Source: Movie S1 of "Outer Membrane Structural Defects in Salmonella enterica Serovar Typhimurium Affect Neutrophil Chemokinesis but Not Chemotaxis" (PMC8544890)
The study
The authors use a three-channel microfluidic device to ask how outer membrane mutations in Salmonella Typhimurium 14028s affect neutrophil migration. Leukocytes sit in the fibronectin-coated central channel; bacteria flow through one outer channel and sterile medium through the other. Porous PEG-DA gel walls let molecules diffuse across but prevent contact.

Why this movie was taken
It shows example tracks of dHL-60 cells (human HL-60 cells differentiated with DMSO into a neutrophil-like state) in one imaged region per strain. After a title card, the top panel shows cells exposed to ΔrfbP bacteria (O-antigen mutant), the bottom panel ΔmsbB bacteria (lipid A acylation mutant). Grey: microscopy image of the central channel. Coloured lines: paths of individual manually tracked cells; the meaning of the stars is not stated. Axes are in µm; x runs parallel to the gradient. Which side faces the bacteria is not labelled in the movie. Images were taken every 1.75 min for 250 min in total; the clock is in minutes. Channel about 700 µm wide.

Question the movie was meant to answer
How do dHL-60 cells move over time when exposed to each mutant, and do their movements differ between the two?

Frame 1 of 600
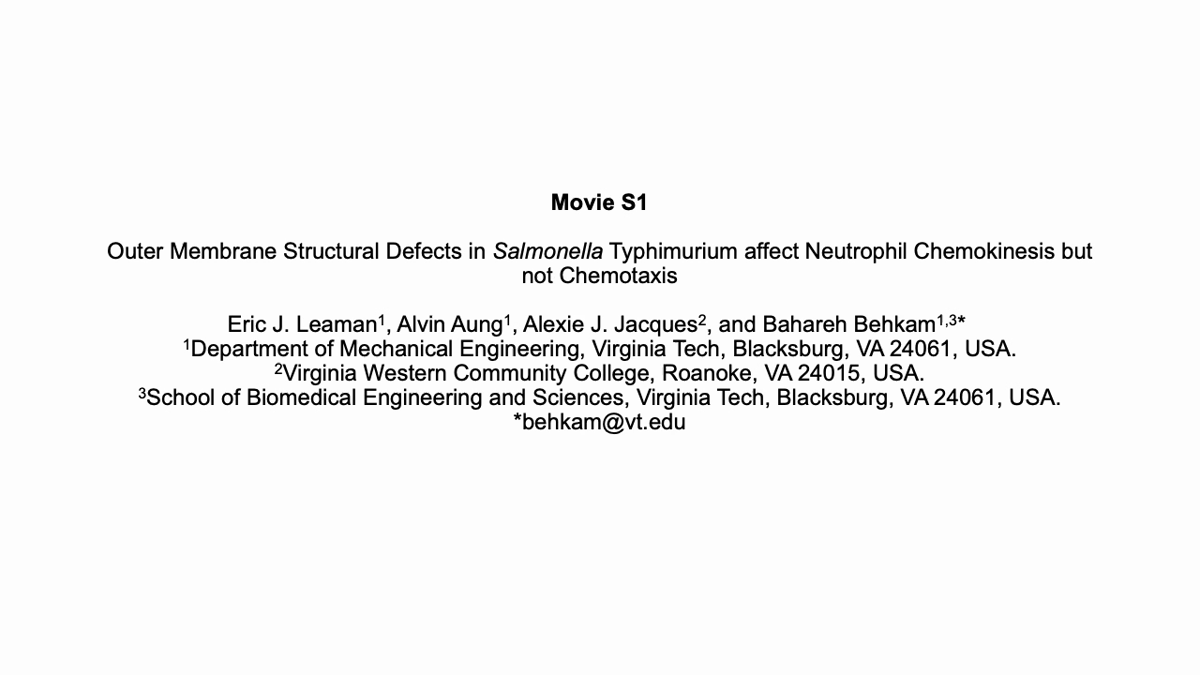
The system is a neutrophil-like cell reading bacteria it cannot touch. dHL-60 cells grip fibronectin through integrins and crawl by pushing out an actin-rich front, driven by Rac and Arp2/3, while RhoA and myosin contract the rear. In neutrophils generally, receptors such as FPR1 sense formyl peptides shed by bacteria and can orient that front up a gradient, while TLR4–MD-2 detects the lipid A of LPS and changes activation, adhesion and speed. Here only molecules that cross the PEG-DA wall can carry the message.

The two mutants alter different parts of LPS. Loss of RfbP blocks the first step of O-antigen assembly, leaving LPS without its long sugar chains but with lipid A intact. Loss of MsbB leaves lipid A one acyl chain short, which is known to weaken TLR4 signalling. The tracks can therefore separate how much cells move (chemokinesis) from whether they drift along the gradient axis (chemotaxis).

No cells are visible yet, so their starting state is unknown. The title card states the authors' conclusion, that membrane defects affect chemokinesis but not chemotaxis; this frame offers no evidence for it, and a few example tracks could only illustrate it.

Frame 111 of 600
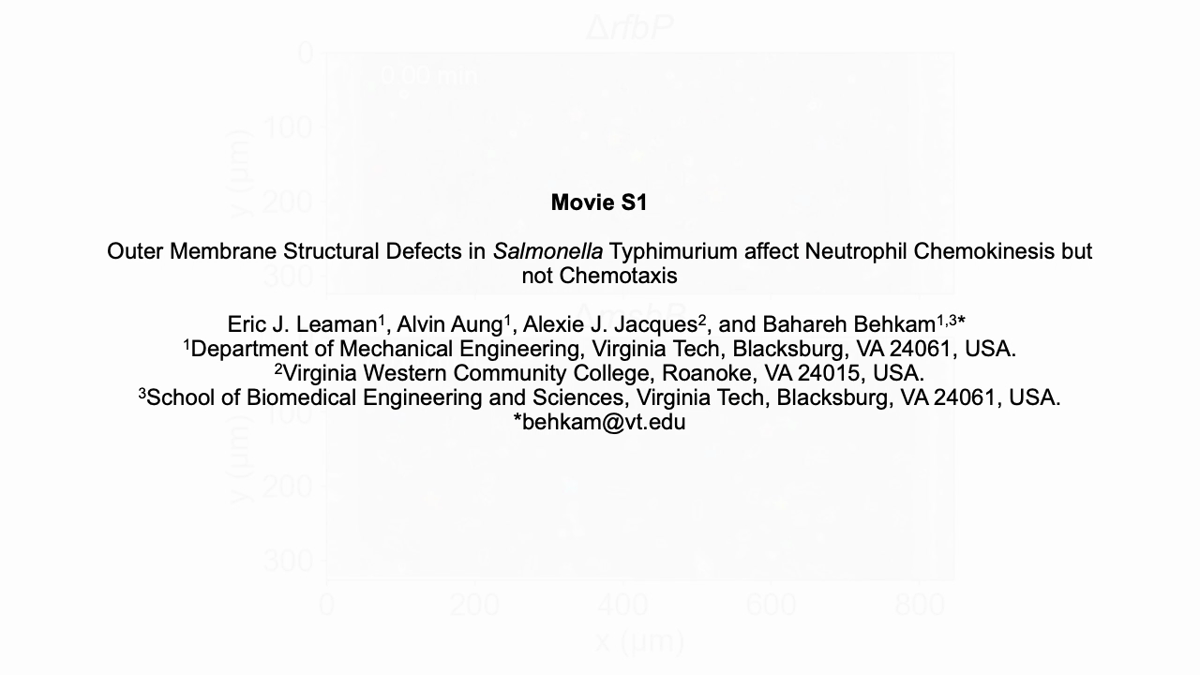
The dHL-60 cells have not yet done anything that can be read as migration: no experimental time passes here, because the title is only dissolving into the first image, whose faint clock appears to read zero. Small separate spots, probably cells, are just discernible across the ΔrfbP channel and more weakly in the ΔmsbB one, so the cells seem to start scattered along the gradient axis rather than gathered against one wall.

That starting layout matters. Cells at different distances from the bacteria probably meet different concentrations of diffusing formyl peptides and shed LPS, and any later bias toward one side would have to come from movement rather than from where they were loaded. Whether the cells are already polarised, and whether the gradient is established at this point, cannot be judged from so faint an image.

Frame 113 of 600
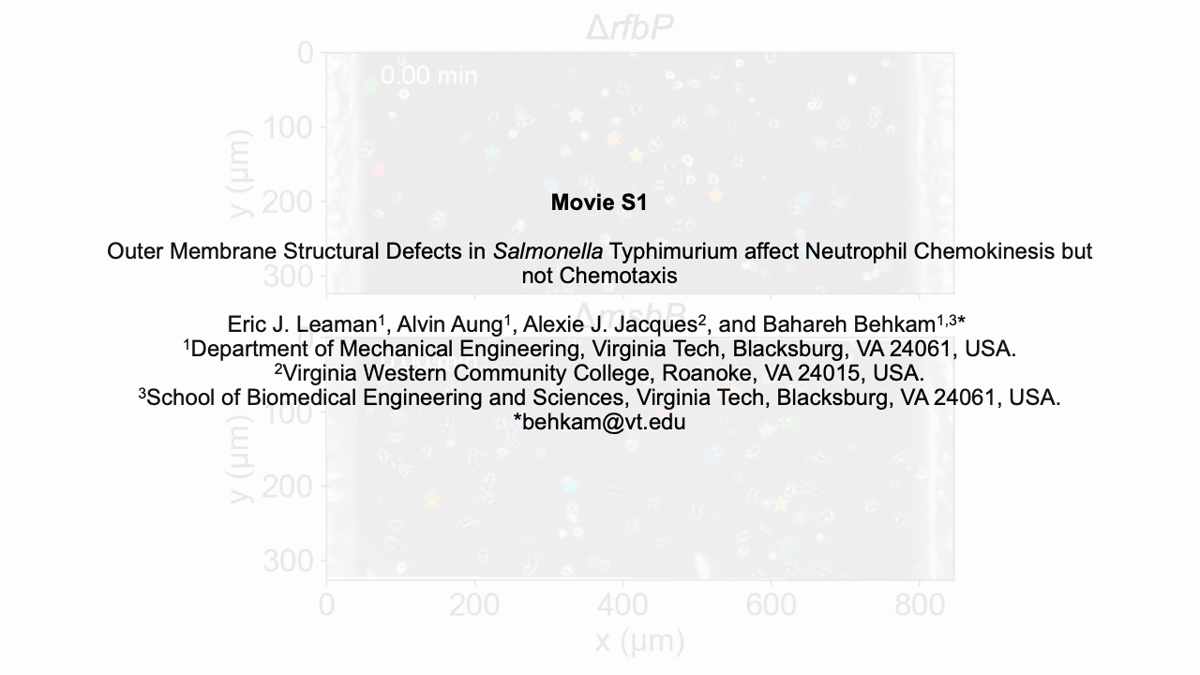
The dHL-60 cells are still at time zero, since the clock reads 0.00 min and only the title is fading, but their starting state can now be read. In both channels they lie scattered between the two gel walls, which firms up the earlier impression that neither population begins gathered on one side.

The cells are not uniform. In the ΔrfbP channel, some are compact and round, while others look irregular or elongated, so some have probably already spread on the fibronectin and begun to polarise. DMSO-differentiated HL-60 cultures are known to be mixed in maturity, and uneven attachment could give the same range of shapes. Such variation would make cells differ in speed even under the same bacterial signal.

Stars mark only a minority of the cells and no paths trail from them yet, so they probably mark where tracking begins. The tracks will therefore sample the population, perhaps favouring motile cells.

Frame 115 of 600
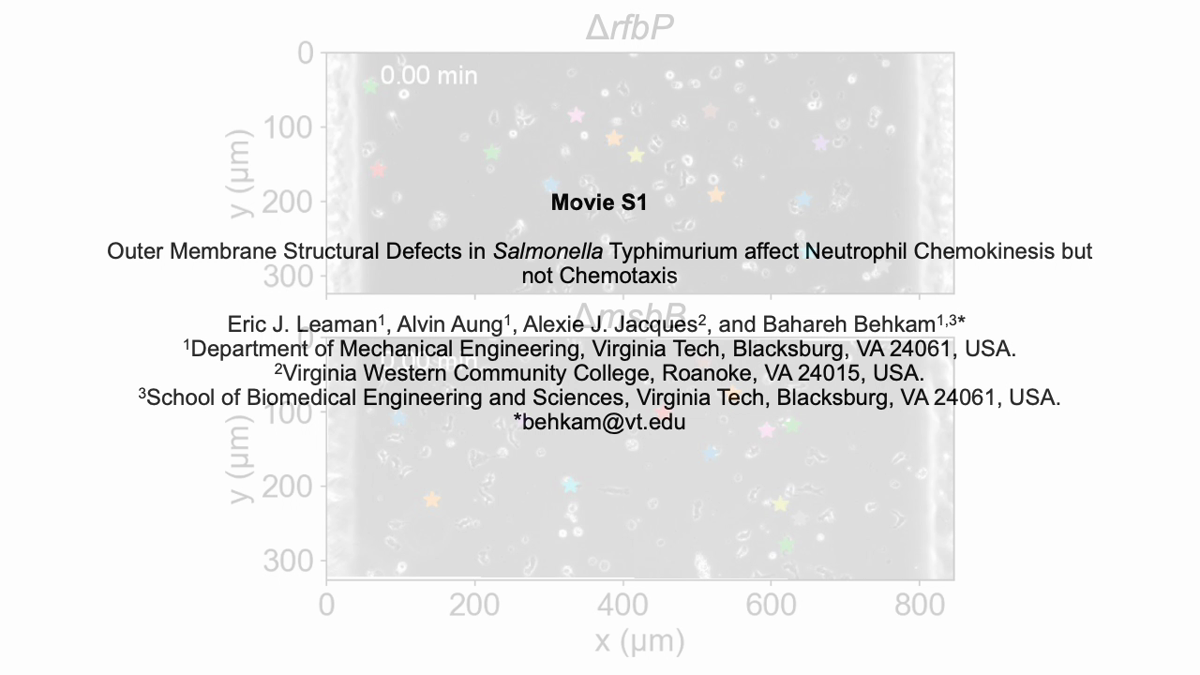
The dHL-60 cells have not moved: the clock still reads 0.00 min, and they only look sharper because the title is fading. The clearer view does extend the mixed starting state to the ΔmsbB channel, where elongated or irregular cells lie among a few compact, round ones. Some cells facing either mutant have therefore probably already attached and spread on fibronectin, so their shape at this point cannot be credited to one LPS defect. A single time point also cannot tell a crawling cell from one that is merely spread.

The starred cells are spread along the gradient axis in both channels, and in the ΔrfbP channel two begin close to one gel wall. If a gradient is already in place, the tracked cells probably start at different attractant concentrations. Those beside a wall also have little room to move toward it, which could make their net displacement misleading as a sign of chemotaxis.

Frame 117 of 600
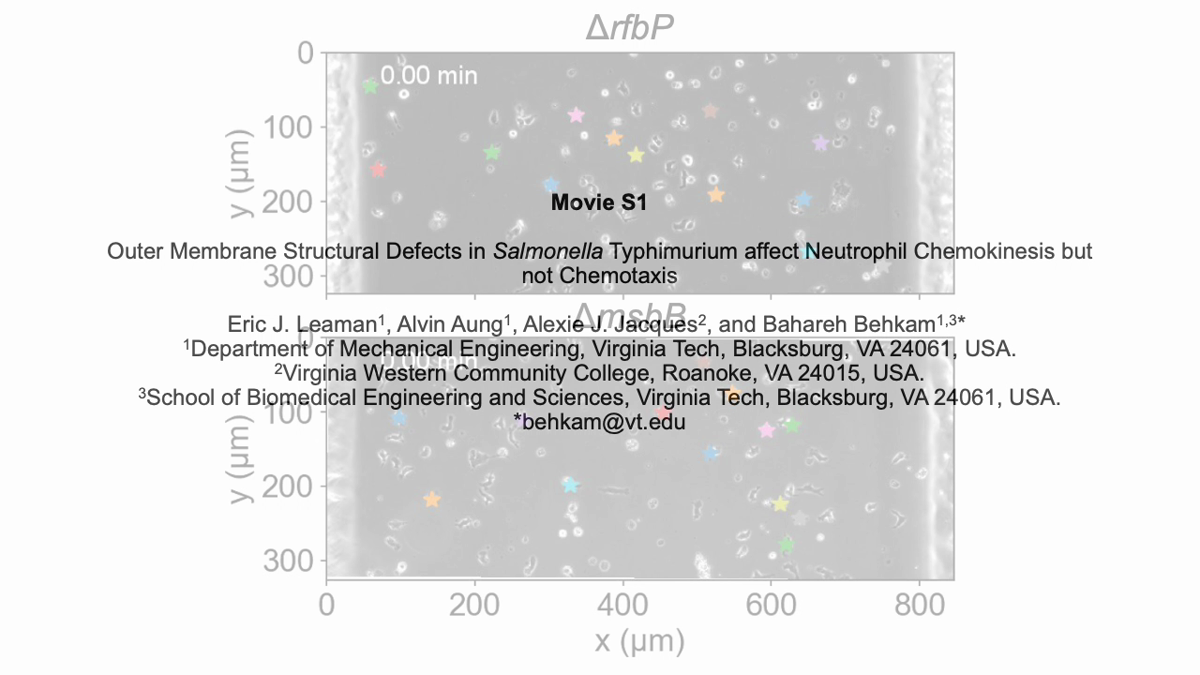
The dHL-60 cells have not moved or changed shape in either channel: the clock still reads 0.00 min and the same cells keep the same positions as the title fades. This is still the starting state, and it says nothing yet about chemokinesis or chemotaxis.

The cells facing ΔrfbP can now be seen not to be evenly spaced, because several lie in touching or nearly touching pairs and small groups while others are isolated. This probably reflects chance settling during loading or incomplete separation of the cells, since no gathering was seen. It could still matter later: in other work, activated neutrophils release leukotriene B4, which attracts and stimulates their neighbours, and close contact can deflect a crawling cell. A tracked cell's path may therefore reflect nearby cells as well as molecules crossing the gel wall.

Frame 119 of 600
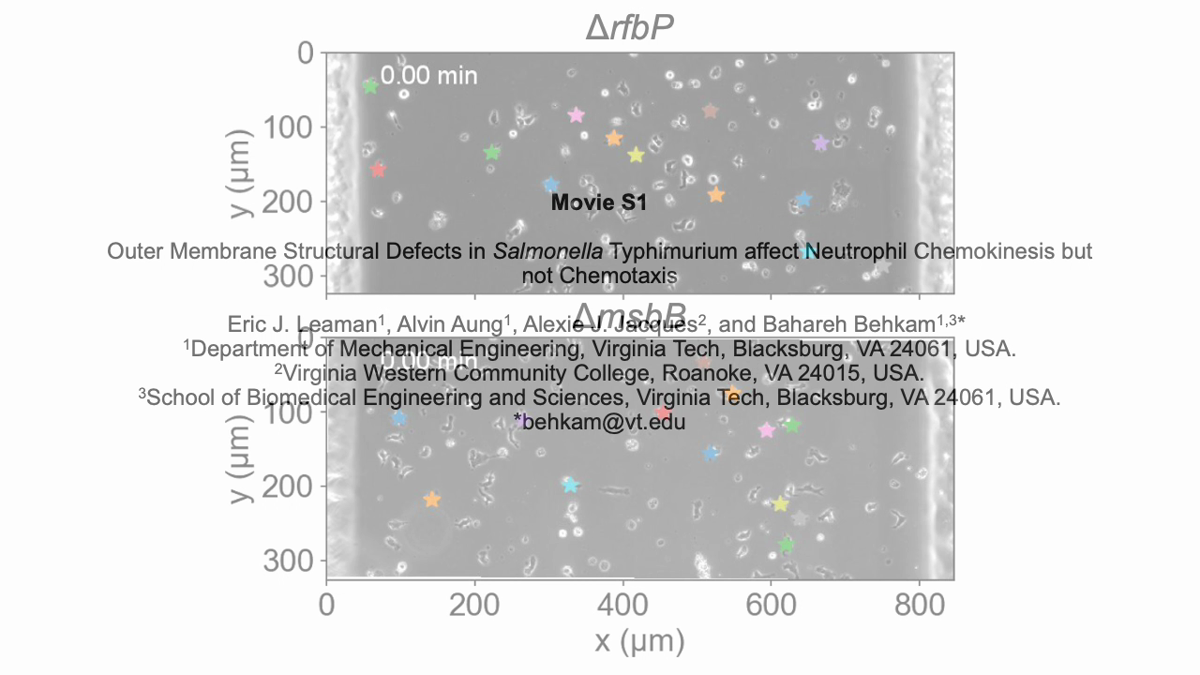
The dHL-60 cells have not responded in any visible way. The clock still reads 0.00 min, and every cell keeps its place and outline while the title fades, so no chemokinesis or chemotaxis can be judged yet.

The clearer view does suggest that the elongated cells share no common direction. In the ΔmsbB channel some lie along the gradient axis while others lie across it or obliquely, and the irregular cells facing ΔrfbP look similarly mixed. If these shapes reflect Rac-driven fronts and myosin-driven rears, the cells have probably polarised in scattered directions. Neutrophils are known to do this on an adhesive surface even without a gradient. A still image cannot show which end is the front, however, and cells in a shallow gradient may steer by biasing their turns rather than by lining up, so mixed orientation does not rule out later chemotaxis.

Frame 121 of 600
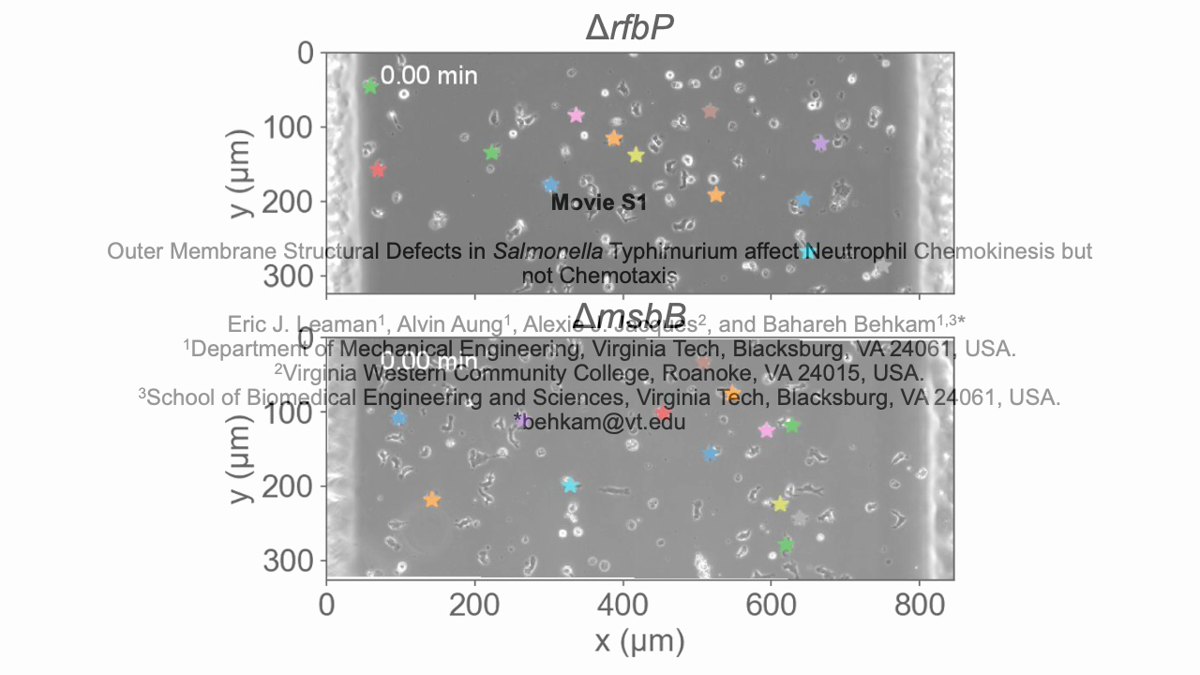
The dHL-60 cells have still not moved or changed shape: the clock stays at 0.00 min and the same outlines persist in both channels while the title fades, so chemokinesis and chemotaxis remain untested.

The clearer image hints at one starting difference. More of the cells facing ΔrfbP have bright phase rims, as thick, loosely attached cells do, while those facing ΔmsbB look flatter and darker. The share of clearly elongated cells is similar, however, at roughly a fifth to a quarter in each channel, so the two populations seem about equally polarised. The rims come from one region each and could partly reflect image contrast. If they are real, weaker attachment could be an early response to the bacteria, since the time between exposure and the first image is not given, but a different cell batch or settling time on fibronectin is just as plausible. Because loosely attached cells usually have to spread before they crawl, an early speed difference could partly come from this starting state rather than from the LPS defect.

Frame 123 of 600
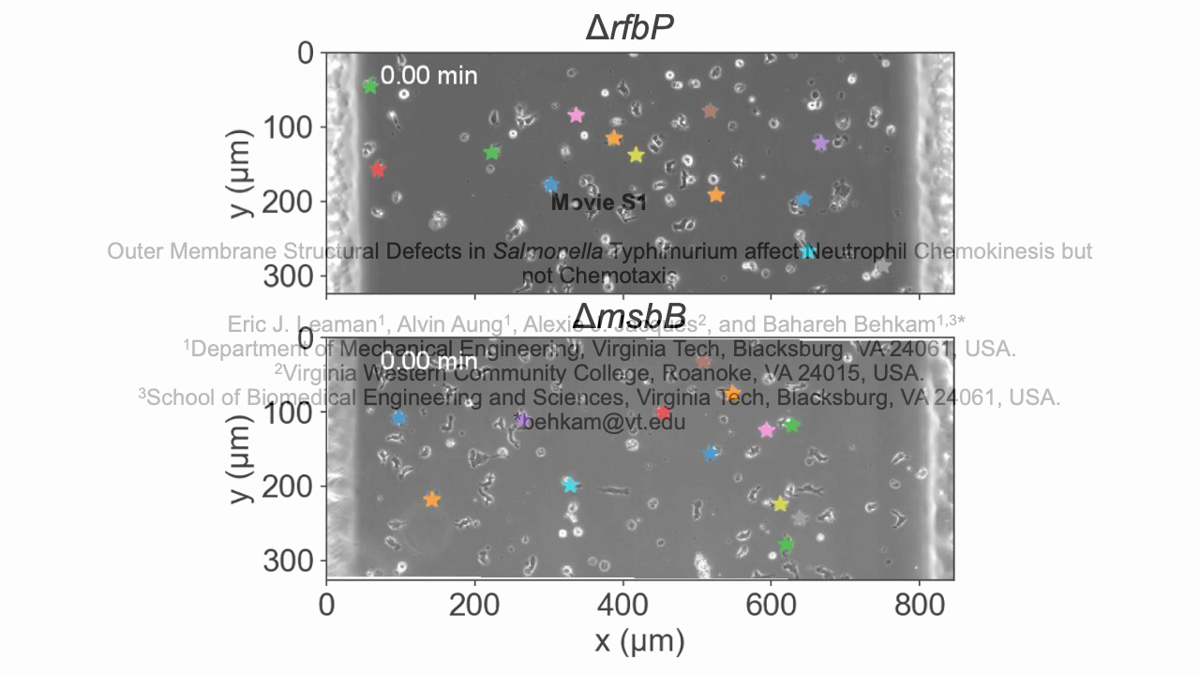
The dHL-60 cells have not moved, spread or rounded up in either channel. The clock still reads 0.00 min and each cell keeps its place and outline as the title fades, so the mix of rounded and elongated cells remains a starting condition and no response to either LPS defect can be inferred.

One refinement to my earlier note on the starred cells: those facing ΔmsbB span the gradient axis but not evenly, with roughly two-thirds in the same half of the channel, while those facing ΔrfbP are more evenly spread. If the stars mark track starts, the two sets may sample different parts of the gradient. Chemoattractant receptors are known to read direction best when ligand is near their binding affinity, so starting position could affect steering as well as strain. Which half is nearer the bacteria is not shown.

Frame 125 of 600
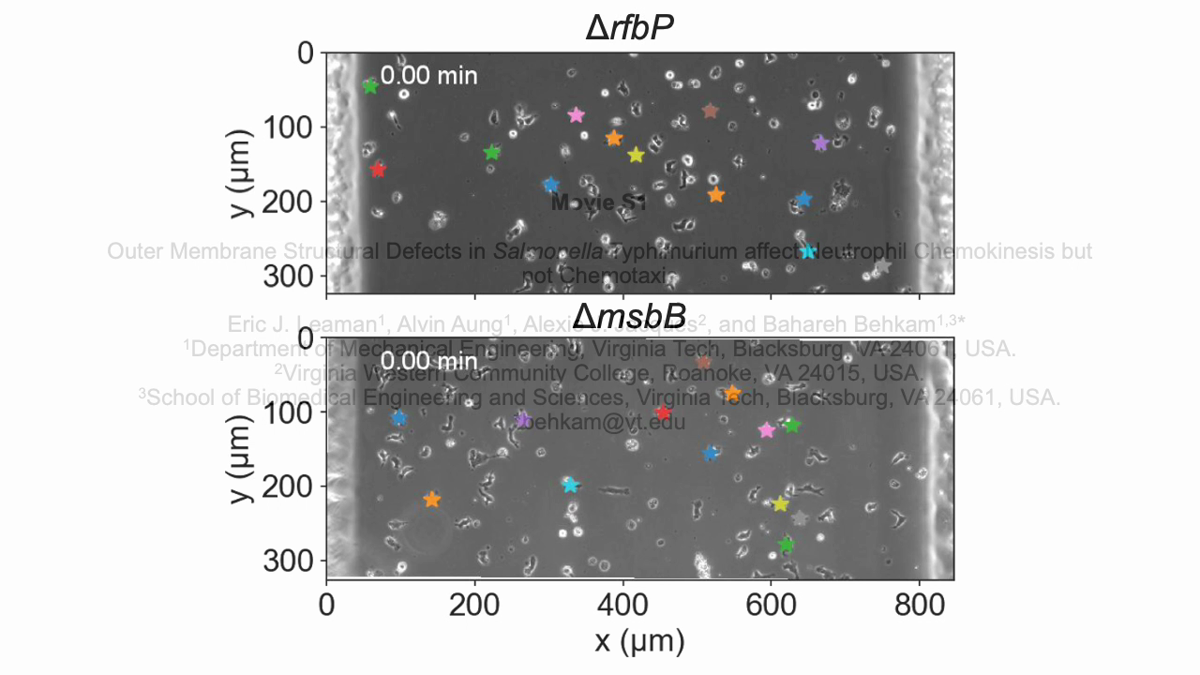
The dHL-60 cells have not moved or changed shape facing either mutant. The clock still reads 0.00 min and every cell holds its place and outline while the title fades, so neither chemokinesis nor chemotaxis can be judged.

One detail of the starting state bears on adhesion. Near mid-channel facing ΔmsbB, what looks like a single cell is drawn out thinly over roughly 40 µm, a few times the width of the rounded cells. In neutrophils generally, such stretching can occur when the front advances but RhoA–myosin contraction fails to free an integrin-anchored rear. If that holds here, this cell had probably begun crawling before the first image and was gripping the fibronectin firmly. Two cells end to end or a strand of debris could look similar, and one example says nothing about the LPS defect. Whether its rear later retracts would help decide.

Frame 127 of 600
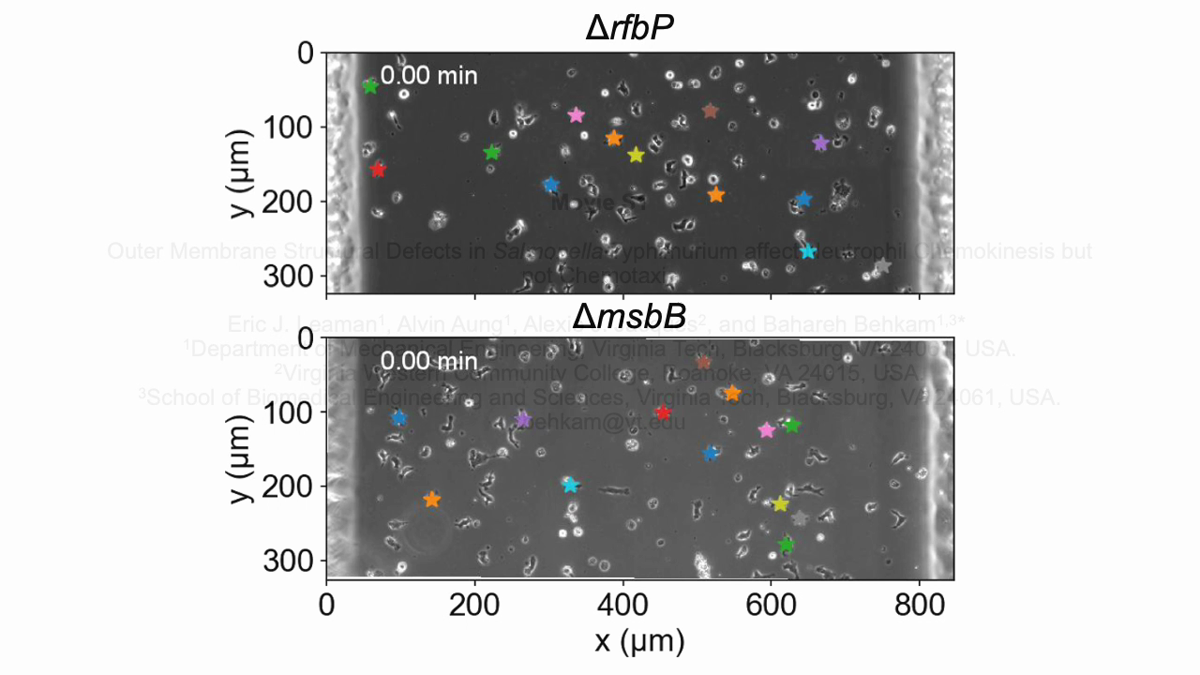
The dHL-60 cells still show no movement or shape change facing either mutant. The clock reads 0.00 min and every outline persists as the title fades, so this remains the starting state.

One refinement to my earlier note on scattered cells: those facing ΔrfbP are not evenly distributed along the gradient axis. The stretch beside the gel wall where two starred cells begin holds noticeably fewer cells than mid-channel. Uneven loading or settling could produce this, as could migration before the first image; a single time point cannot separate them. It matters because randomly crawling cells tend to spread from crowded areas into sparse ones without sensing any gradient. A later rise in cell number near that wall would therefore not by itself show chemotaxis. Directional bias in individual tracks would be better evidence.

